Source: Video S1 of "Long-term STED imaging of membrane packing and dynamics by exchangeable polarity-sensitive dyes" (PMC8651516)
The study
The authors test fluorescent plasma membrane dyes derived from Nile red in STED super-resolution microscopy, in which a strong depletion laser sharpens the image but can also destroy dyes and stress cells.

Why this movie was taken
It compares two dyes in live Ptk2 (potoroo kidney epithelial) cells, untreated apart from staining. Left panel: NR12A, whose 12-carbon chain anchors it in the membrane. Right panel: NR4A, whose 4-carbon chain lets it bind transiently and exchange with dye in the medium. Grey level is dye fluorescence; both dyes are designed to stain the plasma membrane. Excitation 561 nm, 775 nm STED laser at 250 mW, room temperature. The methods give 10 × 10 µm areas, one image every 10 s for 15 min, but the clock here (apparently min:s) ends at 05:16, so this movie's frame interval is unsure. The scale bar is probably 1 µm, as in the matching figure.

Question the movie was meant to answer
How do the fluorescence signal and the appearance of the cell in each panel behave over repeated STED imaging?

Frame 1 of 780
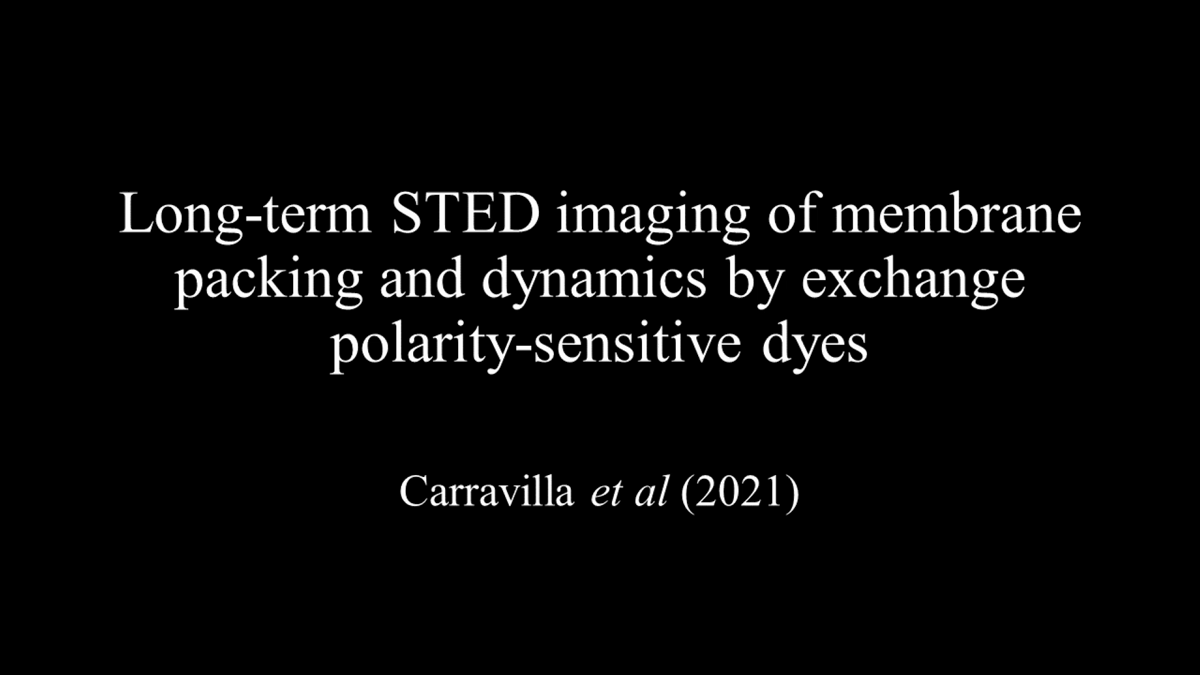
The system is the plasma membrane of living Ptk2 cells, flat epithelial cells from potoroo kidney. Their membrane is a fluid lipid bilayer, rich in cholesterol and sphingolipids in its outer leaflet and coupled to cortical actin beneath. In cells like these it is known to form ruffles, filopodia and endocytic vesicles, so its shape can change within seconds to minutes.

Both dyes carry a Nile red fluorophore, which fluoresces far more strongly in lipid than in water and shifts its emission with lipid packing. NR12A's 12-carbon chain holds it in the bilayer, so molecules destroyed by light can be replaced mainly by lateral diffusion from unexposed membrane. NR4A's 4-carbon chain holds it only briefly, so fresh dye from the medium can replace bleached molecules. Repeated STED scanning will therefore test whether exchange outpaces bleaching. It will also test whether the cell tolerates the light: excited dyes can generate reactive oxygen that oxidises lipids, so a steady signal alone would not prove a healthy membrane.

The cells' state cannot be judged yet, because this frame is only a title card. The first images of each cell must supply the baseline for brightness and membrane shape.

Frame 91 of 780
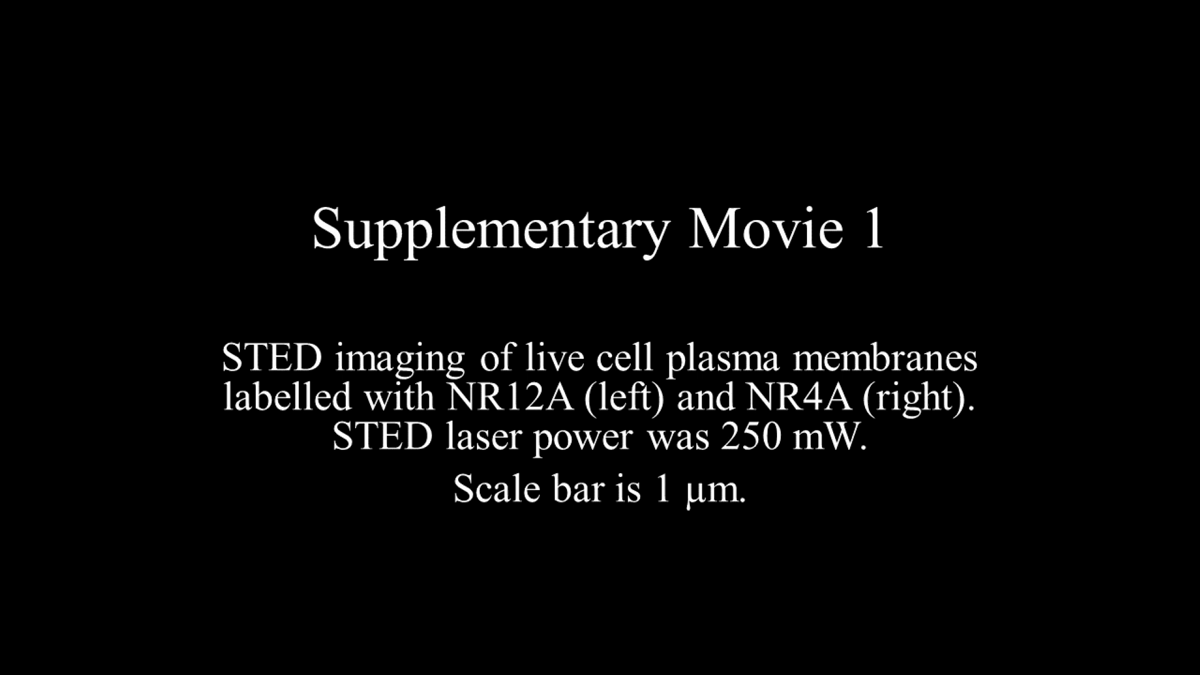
The cells have not appeared yet, so nothing can be said about how their membranes respond; this frame is a second title card. It does confirm that both cells are alive, that NR12A marks the left one and NR4A the right, and that both face the same 250 mW depletion beam. A difference in how long each membrane stays visible could therefore reflect how its dye is replaced, although with one cell per dye, differences between the cells themselves remain possible.

The card also settles the scale bar at 1 µm, which earlier was only probable. At that scale, single filopodia (typically 0.1–0.3 µm wide), ruffle edges and larger endocytic vesicles should be resolvable, whereas individual caveolae or clathrin-coated pits, roughly 60–150 nm across, would sit near the limit of STED in living cells.

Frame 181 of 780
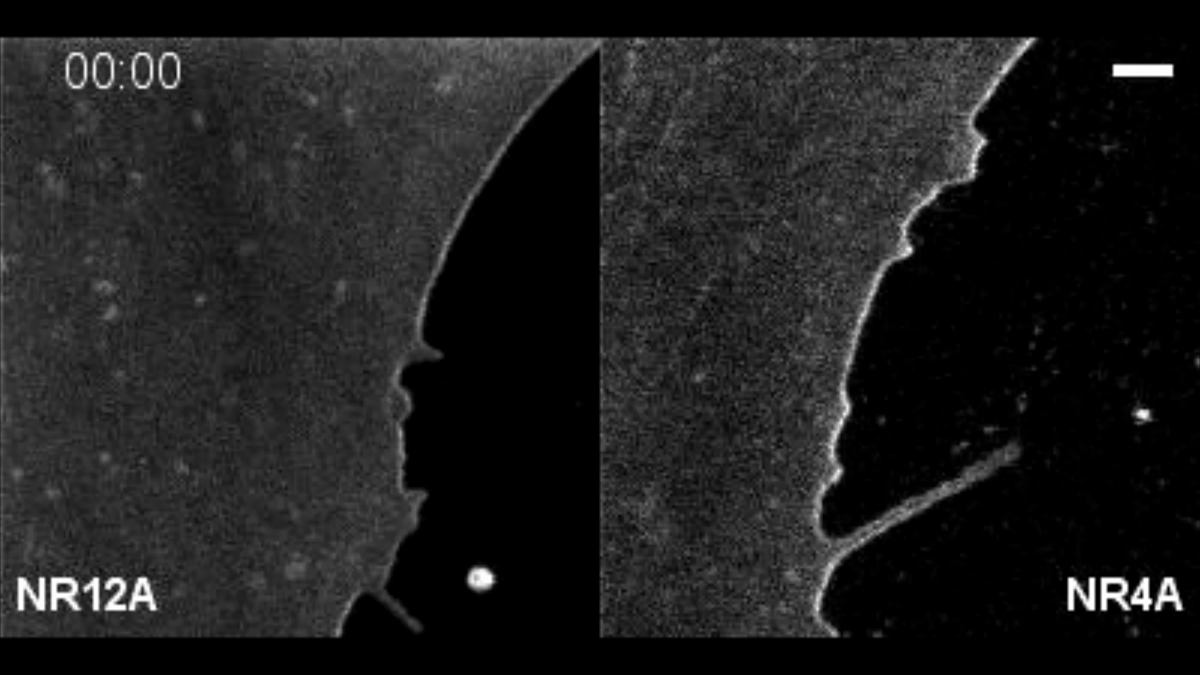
At the start of imaging, both Ptk2 cells have an intact, continuous plasma membrane, which sets the baseline. Each is spread thin at a free edge, so the even dye signal probably comes from its upper and lower membranes lying close together. The margin is brighter where the membrane turns over and is seen edge-on.

The NR12A cell's edge is a smooth arc broken by short points, and the NR4A cell's is scalloped and carries a straight process about 3.5 µm long and 0.3 µm wide. Such shapes usually arise where actin bundles or adhesions hold out a membrane under tension; the process could be a filopodium or a retraction fibre, and only its movement could tell.

The NR12A cell also has scattered spots of about 0.2–0.3 µm, possibly endocytic vesicles or small membrane folds; they are sparser in the NR4A cell. Brightness should be followed within each cell, as the display scaling may differ.

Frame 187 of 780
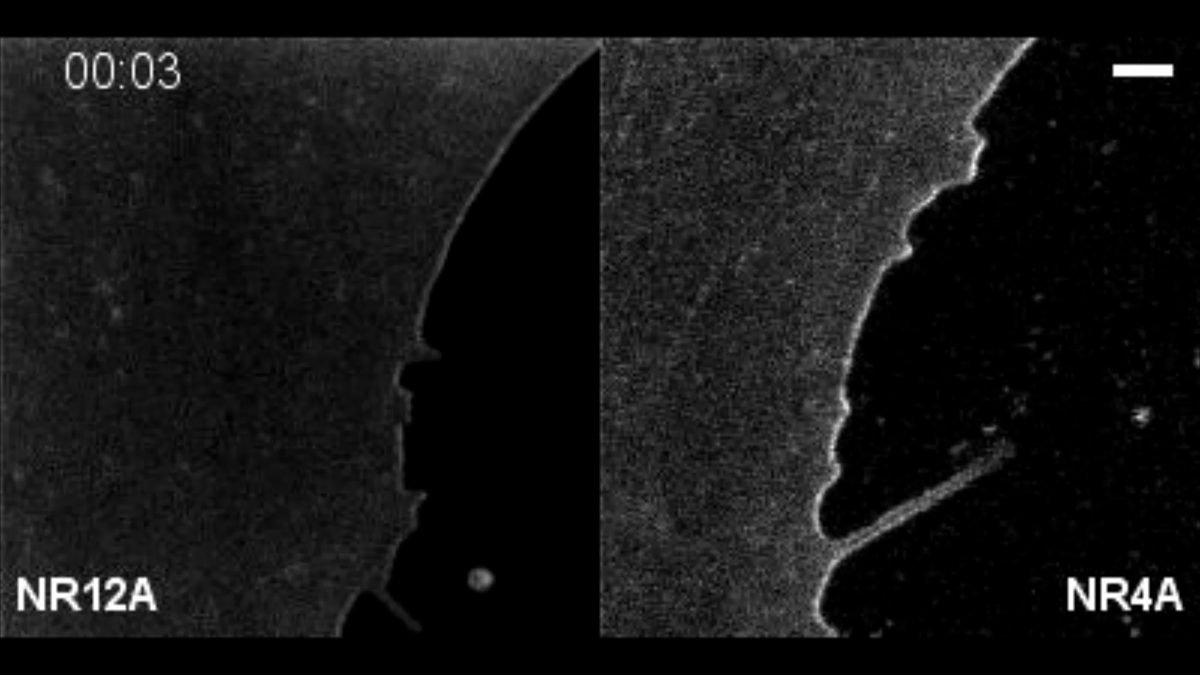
The NR12A-stained membrane is losing working dye faster than diffusion can replace it. Within about 3 s, probably a single scan, its sheet and margin fall to roughly half their starting brightness. The cell outline keeps its points and notches, so the likely cause is photobleaching rather than membrane loss or retraction. A stained particle off the cell dims by a similar fraction, which also points to the light rather than a cell response. In Ptk2 cells a labelled phospholipid has been measured to diffuse at about 0.4 µm²/s (PMC4484492), so in 3 s fresh NR12A could spread only some 2 µm in from unexposed membrane.

Most of the NR12A spots fade with the sheet, so their disappearance is no evidence of vesicle traffic.

The NR4A cell also loses signal in this first interval, but only about 10–15% in sheet and margin. Exchange therefore does not fully cancel bleaching at once; it limits the loss, as expected if intact dye from the medium replaces bleached molecules between scans. The scalloped edge and process hold their shape, so neither cell shows visible damage yet.

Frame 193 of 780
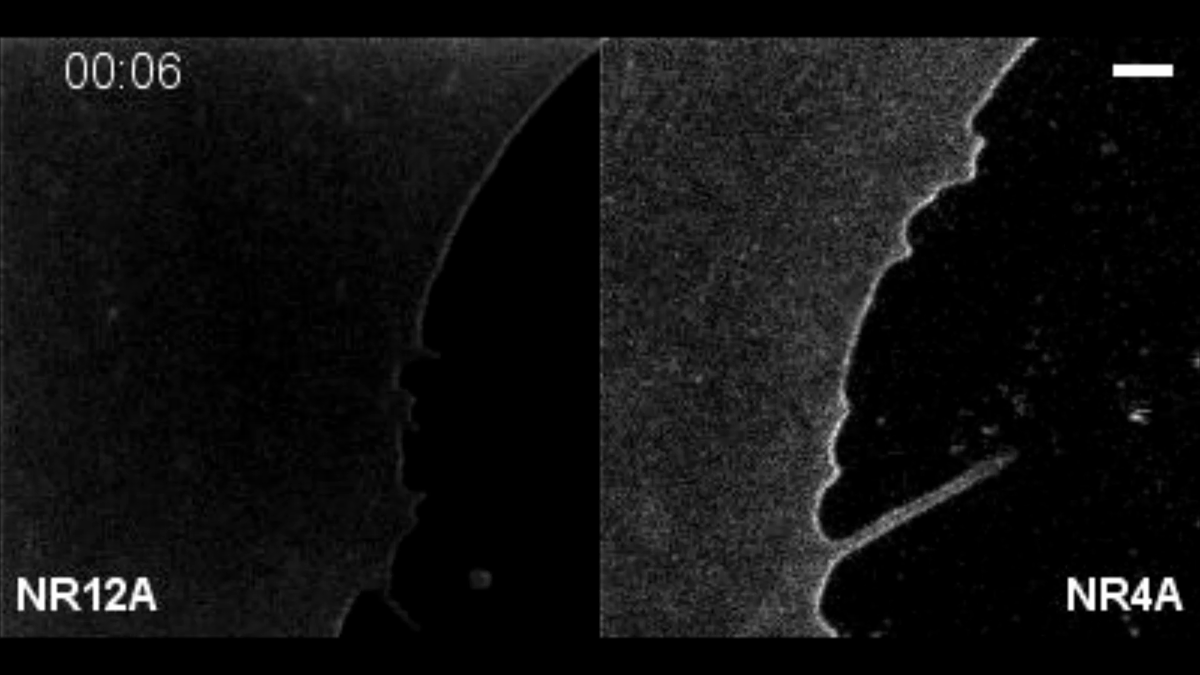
The NR12A-stained membrane is still losing working dye after what is probably a second scan, and the loss is uneven. The middle of the exposed sheet falls by another 60% or so, to less than a fifth of its starting brightness, while the upper margin and the sheet near the top and left borders lose only about a third. That pattern fits fresh NR12A diffusing in from unexposed membrane and being bleached before it reaches the centre, although uneven illumination could contribute. The off-cell particle, which has no connected membrane to resupply it, dims by about the same fraction as the central sheet, so the centre is behaving as if it had almost no supply.

The cell still keeps its notches and points, so its edge has not measurably retracted. One spot stays visible in place, so it could be a fold or a stationary vesicle.

The NR4A membrane loses only a few per cent more and is already near a plateau at about 85% of its start, with its scalloped edge and process essentially unchanged. That supports replenishment from the medium, which can reach every part of the exposed surface directly. Six seconds is too short to judge light damage in either cell.

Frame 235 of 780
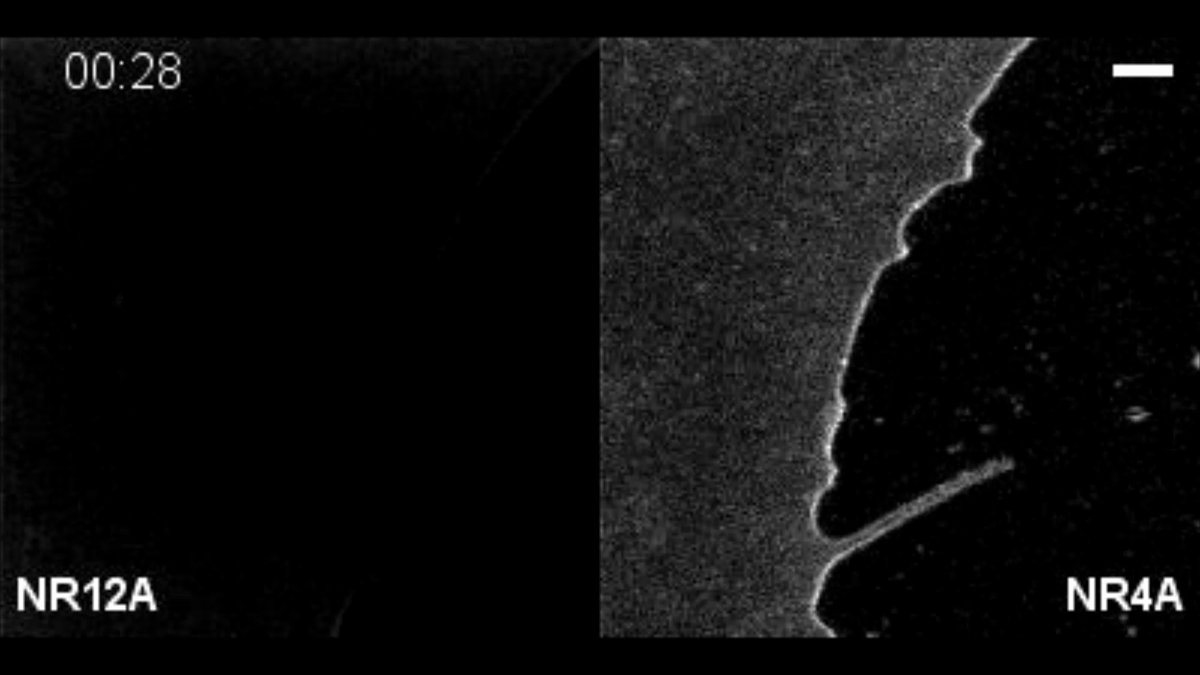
The exposed NR12A membrane has nearly run out of working dye. Its central sheet and lower margin go first, mostly by about 12 s, and by 28 s only traces remain along the upper margin and near the patch borders. The centre fades almost as fast as the isolated off-cell particle, whereas the borders fade more slowly, which strengthens the case for a supply from unexposed membrane. At the 0.4 µm²/s reported for a phospholipid in Ptk2 cells (PMC4484492) to 1 µm²/s, dye could diffuse some 7–10 µm in 28 s, so the centre probably stays dark because each scan destroys molecules on their way in. The cell itself is probably still there, but the display's black cutoff hides weak signal, so its edge and health can no longer be followed.

The NR4A sheet holds its plateau at about 85% of the start and the margin recovers to above 90%, as expected if exchange with the medium keeps pace with bleaching. Its scallops persist, but the margin may have drawn in by under 0.1 µm and the process tip has swung slightly sideways. Such small movements could be ordinary edge dynamics and do not demonstrate light damage.

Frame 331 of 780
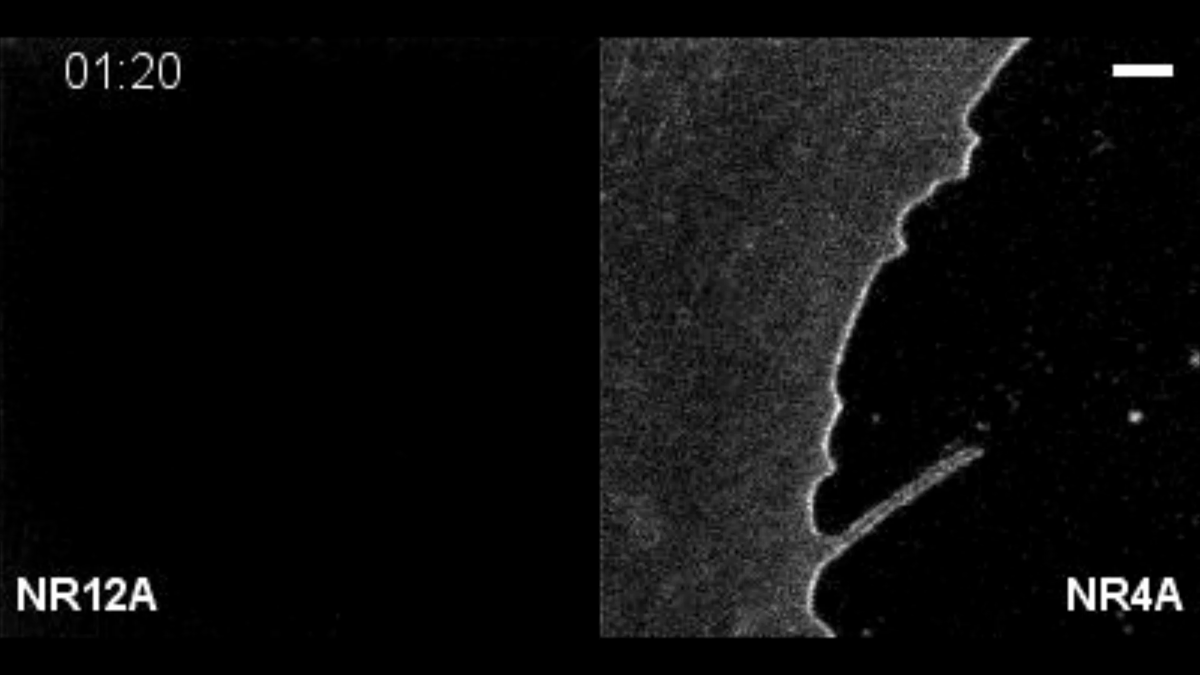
The NR4A cell is slowly drawing in its process: from 28 s to 1:20 it shortens by about 0.35 µm and swings roughly 7° toward the upper margin, mostly after 44 s. Nearby particles move far less, so this is not stage drift. A tip that sweeps sideways cannot be firmly anchored, which favours a filopodium, or a retraction fibre that has let go. Loss of actin at its tip or rearward flow into the cortex could shorten it, but actin is unlabelled. Its two membrane walls are now partly resolved.

The scalloped margin barely moves, so the cell is not retracting overall. A faint ring about 0.7 µm across becomes clearer in the sheet from 44 s, possibly a macropinosome or a membrane dimple.

The NR4A sheet brightens by about 5% across its width, its middle included, and the margin returns to its starting level. Supply from the medium is therefore slightly outrunning bleaching, although a small focus change could add to this. The upper NR12A margin fades out by about 1:00, but a weak glow lingers along the border facing the cell interior, where unexposed membrane adjoins the patch. That cell's response stays hidden.

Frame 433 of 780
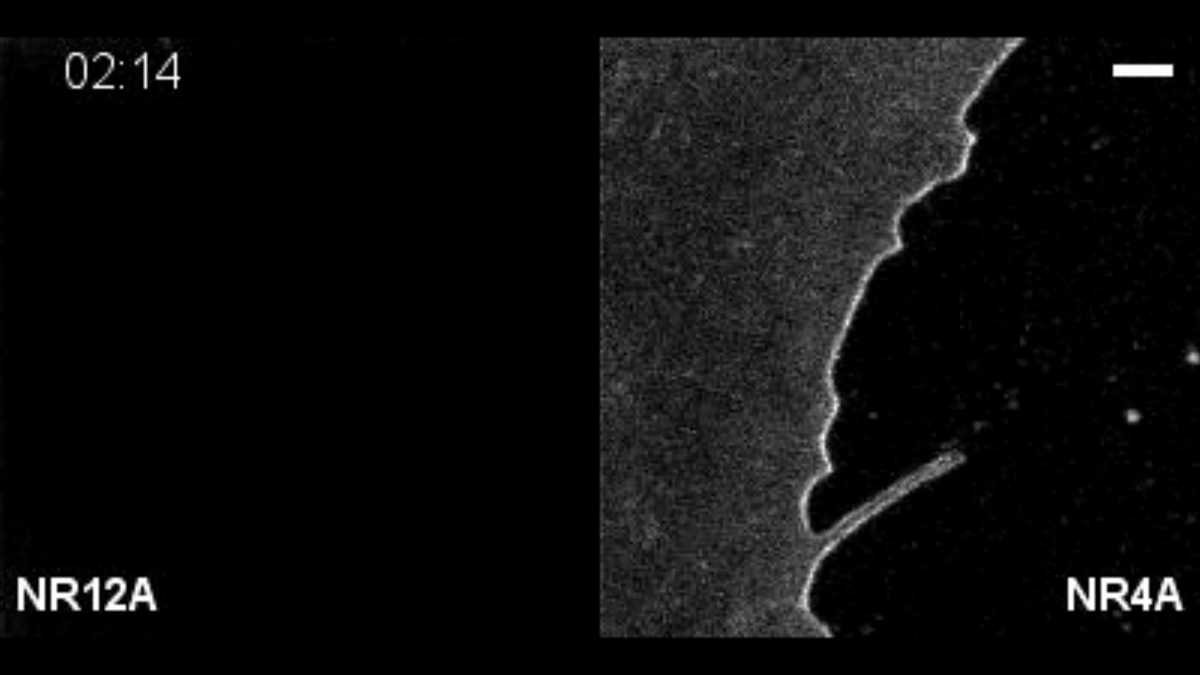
The NR4A cell keeps withdrawing its process, but the retraction is slowing. The tip draws back by about another 0.25 µm, more than half of it by 1:29, while the sideways swing has stopped. The base stays attached and the width barely changes, so the process is being shortened without collapsing or beading. That fits gradual actin loss or rearward flow, though membrane tension pulling on a freed retraction fibre remains possible.

The bay beside its base deepens by roughly 0.1 µm, probably through local cortical pull. Most of the remaining edge shift matches slight drift of the off-cell particles, so the cell as a whole is not clearly retracting or blebbing. The faint ring stays in place until at least 2:04, which gives no sign of a macropinosome travelling inward.

The NR4A sheet and margin roughly hold their brightness, suggesting that exchange now nearly balances bleaching. The NR12A cell remains unreadable.

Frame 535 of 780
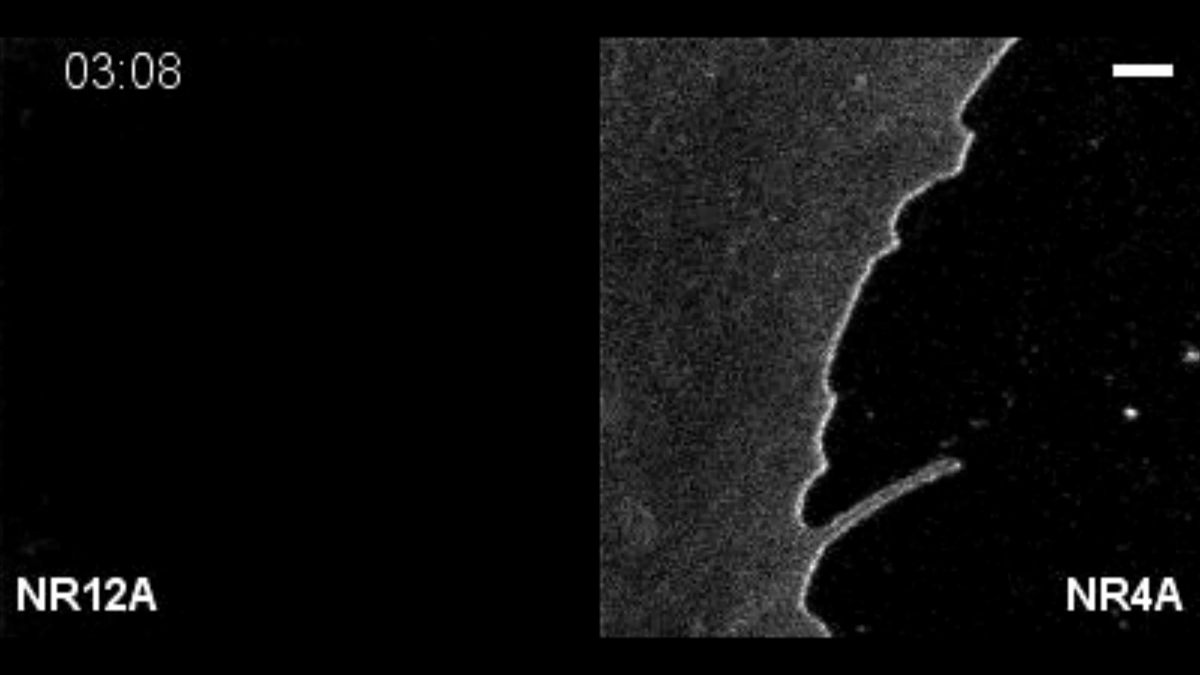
The NR4A cell has stopped shortening its process, which stays about 2.7 µm long but now bends. Its base holds, while its outer half tips back away from the upper margin, lowering the tip by roughly 0.15 µm relative to the off-cell particles, in steps between about 2:20 and 3:08. This partly reverses the earlier swing and confirms that the tip is free. Actin loss or rearward flow, if they drove the shortening, have probably paused or been balanced by assembly. The bend could come from fluid motion, fluctuations or a softer core, and does not by itself show light damage.

The margin shifts little beyond the drift of the particles, with no blebbing. The faint ring remains nearly stationary at 3:08, which makes a lasting membrane dimple or tethered compartment likelier than an inward-moving macropinosome.

The NR4A membrane keeps its brightness, so exchange still roughly matches bleaching. The exposed NR12A sheet does not recover, but from about 2:55 a few very faint NR12A-stained spots and a short streak appear within about 1 µm of the border facing the cell interior. Dye arriving as discrete folds or vesicles, more than as an even sheet, would look like this.

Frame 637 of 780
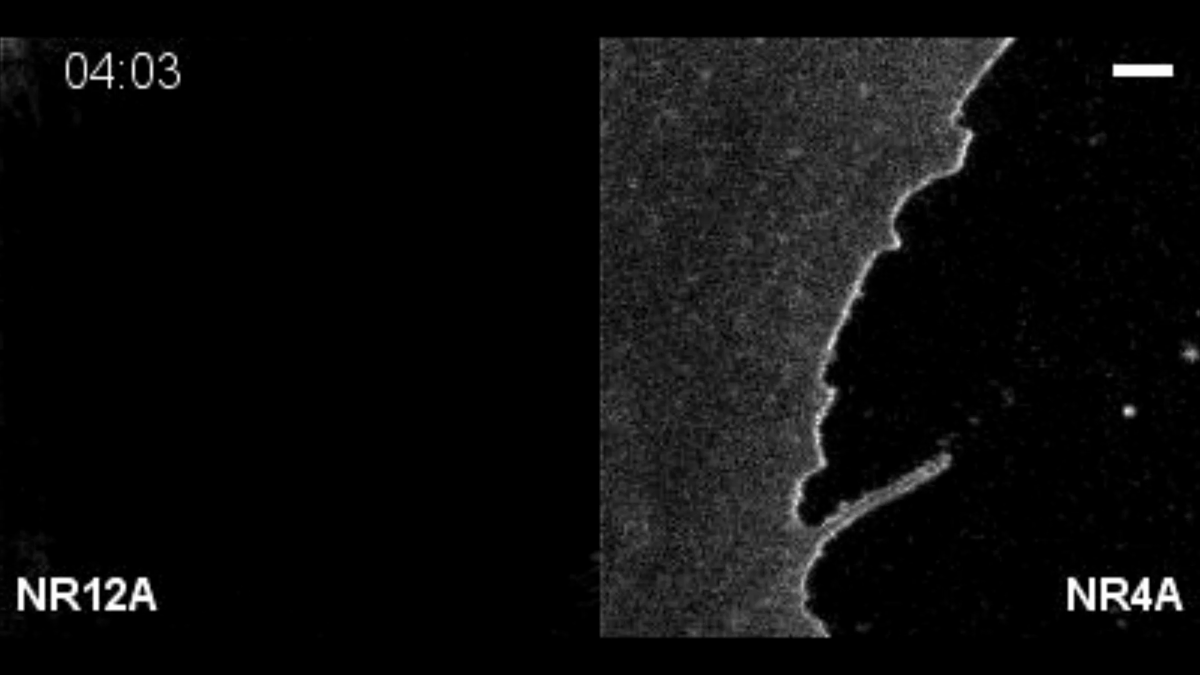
The NR4A cell is changing the fine shape of its membrane, even though its dye signal holds. Its margin, smooth at 3:08, gains small bumps of about 0.1 µm from roughly 3:34, and by 4:03 its lower half is serrated. A bump also appears near the base of the process by 3:44, and small spots become more common in the sheet. Local detachment from the cortex, budding or small folds could produce this. Lipid oxidation or cortical damage from the light is a plausible trigger, but without an unexposed cell normal remodelling cannot be excluded.

The process shortens again, by roughly 0.1 µm, and its outer half swings back up, so its pause was temporary. The faint ring persists in nearly the same place, dimmer than before, which again argues against a travelling macropinosome.

The NR12A patch also shows a brief sign of its cell. At 3:34 a bright-rimmed loop about 1 µm long appears within one scan at a border corner and stays, and at 4:03 a ragged, streaked piece more than 1 µm long lies in the medium beyond the margin for a single scan. Stained membrane from unexposed parts may be folding in and coming loose there too, but the signal is too weak to prove damage. The centre stays dark.

